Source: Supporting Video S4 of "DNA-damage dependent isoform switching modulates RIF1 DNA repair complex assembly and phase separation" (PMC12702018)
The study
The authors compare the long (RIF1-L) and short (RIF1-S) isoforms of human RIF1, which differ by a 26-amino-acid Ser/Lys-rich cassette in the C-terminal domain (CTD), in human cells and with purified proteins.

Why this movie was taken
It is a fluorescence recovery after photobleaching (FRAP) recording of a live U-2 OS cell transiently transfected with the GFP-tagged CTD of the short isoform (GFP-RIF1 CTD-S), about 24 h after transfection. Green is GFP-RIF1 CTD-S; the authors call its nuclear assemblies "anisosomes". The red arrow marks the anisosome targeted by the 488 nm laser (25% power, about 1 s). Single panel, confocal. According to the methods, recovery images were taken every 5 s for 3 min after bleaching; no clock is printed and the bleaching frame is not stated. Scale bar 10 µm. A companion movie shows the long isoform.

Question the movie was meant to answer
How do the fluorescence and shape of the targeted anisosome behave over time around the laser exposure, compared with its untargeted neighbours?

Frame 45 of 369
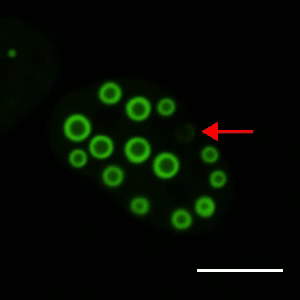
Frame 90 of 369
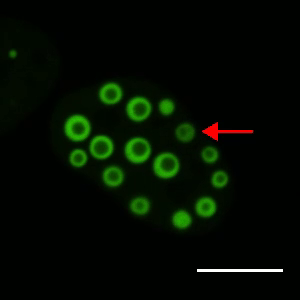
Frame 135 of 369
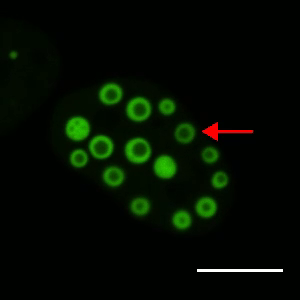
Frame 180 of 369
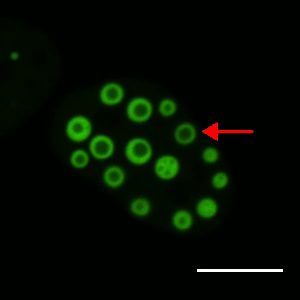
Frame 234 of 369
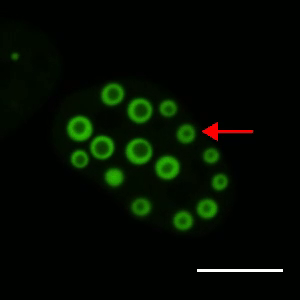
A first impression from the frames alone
RIF1 CTD-S anisosomes cycle: slow hollowing, then abrupt loss of the core, then rebuilding. Seen: individual bodies change from ring to smaller, brighter filled disc, usually within one 5 s image. They then turn mottled and become rings again. Ten untargeted bodies collapse twelve times, out of step, while nearby rings persist in the same plane. The background treats anisosomes as shells to be bleached and does not mention cycling without a bleach. Inference: dilute fluid gathers in a core, escapes through a fluid shell, and the shell reseals. Equilibrium phase separation alone would not sustain repeated cycles, so some drive is needed, such as osmotic imbalance, enzymatic modification, chaperone/ATP activity or imaging light.

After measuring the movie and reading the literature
Hollow nuclear droplets suddenly fill, then hollow again
In one living cell, 10 of 14 hollow protein droplets that the laser did not target suddenly lost their dark core and became small filled balls, 12 times in about three minutes, and most of those with time left hollowed out again.

Untested first: no movie lowers the imaging light, omits the bleach in a single plane, or alters ATP or chaperones. What powers the behaviour, and whether it occurs in the dark, is unknown.

RIF1 CTD anisosomes are hollow droplets, a protein-rich shell around a protein-poor core. The source paper describes loss of the donut shape only for shells hit by the laser. In this one cell, 10 of 14 shells that were not targeted also lost it, 12 times, out of step; 2 did so twice, 4 never, and the target collapsed again about 85 s after bleaching. The dark core vanishes, usually in one image; radius falls to 0.83-0.89, brightness rises 1.16-1.38-fold, and in-plane signal barely changes. Small vacuoles then appear and merge into a new core: 7 of 12 events get back to within 0.1 of their earlier core/rim ratio, 2 partly, and 3 come too close to the end. Neighbouring rings stay unchanged, so focus drift is unlikely.

A second cell (S5, long isoform) shows collapse in 3 of 22 untargeted bodies and twice in the target. A third (S3, a 5KQ variant at 1.1 s per frame) shows at least three collapses. In one, a nested shell is open on its thin side and an inner body lies in the gap before the crescent rounds into a ball. Rupture with loss of the core is therefore my best reading for S4 too (about 80%), but no pore is resolved in any of its 12 events, and the fitted hole volume predicts less shrinkage than measured in 13 of 13. An active drive is inference only.

The bleach as sole cause is neither shown nor excluded. Nothing collapsed in the 20 s before it, a blank expected about 29% of the time. One body was already re-hollowing by then, and timing is unrelated to distance. Cores of near neighbours shift toward the bleached body in S4 (p = 0.0004) but not in S5 (p = 0.25).

One consequence for the paper: it scores the frames of "solid ball" and "donut" and reads delay as stability. In the one long-isoform target available, the bleached shell keeps its size for 25-30 s and then collapses into the "solid ball", so the score may mix collapse timing with recovery. Fig. 7F shows the short-isoform donut filled again at 95 s, unlabelled.

The nearest work is PMC10582082: synthetic fuelled coacervates that repeatedly expel their core and collapse; DNA droplets pop similarly (PMC10275875). What remains new is the sequence in untargeted condensates of living nuclei. Yu 2021 was not read.

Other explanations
1. Imaging-light-driven cycling (30-40%, compatible with rupture): not testable here.
2. Collapses all caused by the bleach pulse (20%): for it, 0 events caught in the 20 s pre-bleach and near-neighbour lopsidedness in S4. Against it, body 13 was re-hollowing before the bleach, collapses continue to the end, and collapse time is unrelated to distance (rho 0.07, p 0.81).
3. Core dissolving or mixing without a pore (12%): for it, no pore resolved in S4 and the hole-volume fit does not close. Against it, abrupt shrinkage and the one opening in S3.
4. Focus or off-equator view (3%): bodies become smaller and brighter with mottled intermediates while neighbours stay unchanged; no z-stack to close it.
5. Fusion of small bodies (3%): bodies collapse without a partner merging and get smaller.
6. Display or compression artefact (<1%): body-specific, across real image changes.

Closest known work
Nearest: PMC10582082 (opened), chemically fuelled synthetic coacervates: several vacuoles fuse into one; where the shell is too thin its interior is expelled and the shell collapses to a droplet, repeatedly. Same sequence; differs in being synthetic and seen during dissolution. Left as new: the same shape sequence in protein condensates in a living nucleus, in bodies not targeted by the bleach (3 cells, 3 constructs).
PMC10275875 (opened), DNA droplets with restriction enzyme: vacuole growth and popping through a pore, period tens of minutes; in vitro.
PMC12688062 (opened), TDP-43 shells in yeast: uniform-to-shell change via Sis1/Hsp70, and fusion; no collapse cycle in the passages read.
PMC13553071 (opened), TDP-43 2KQ anisosomes: FRAP and fusion; no collapse in the passages read.
PMC11465050 (opened), hollow opto-poly-PR nuclear condensates: low mobility; no collapse in the passages read.
PMC12594852 (abstract only): FUS-ERG/DNA hollow co-condensates.
Yu 2021, the founding TDP-43 anisosome paper, was not returned by the search and not read, so prior report there cannot be excluded.

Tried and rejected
Wave of collapses from the bleach: no dependence on distance (rho 0.07, p 0.81) or body size (rho 0.25, p 0.39). Lopsided core as a general trigger: bodies 2, 7, 9 were lopsided before collapse, but 10, 13, 14 were nearly centred and 1 and 6 stayed lopsided without collapsing. Released-fluorescence halo: none in 6 of 6 events measured (change at most 1 grey level); a dark core fluid would give none, so this neither supports nor refutes expulsion. Hole-volume balance: did not close in 13 of 13. Core shift toward the target in S5: absent.

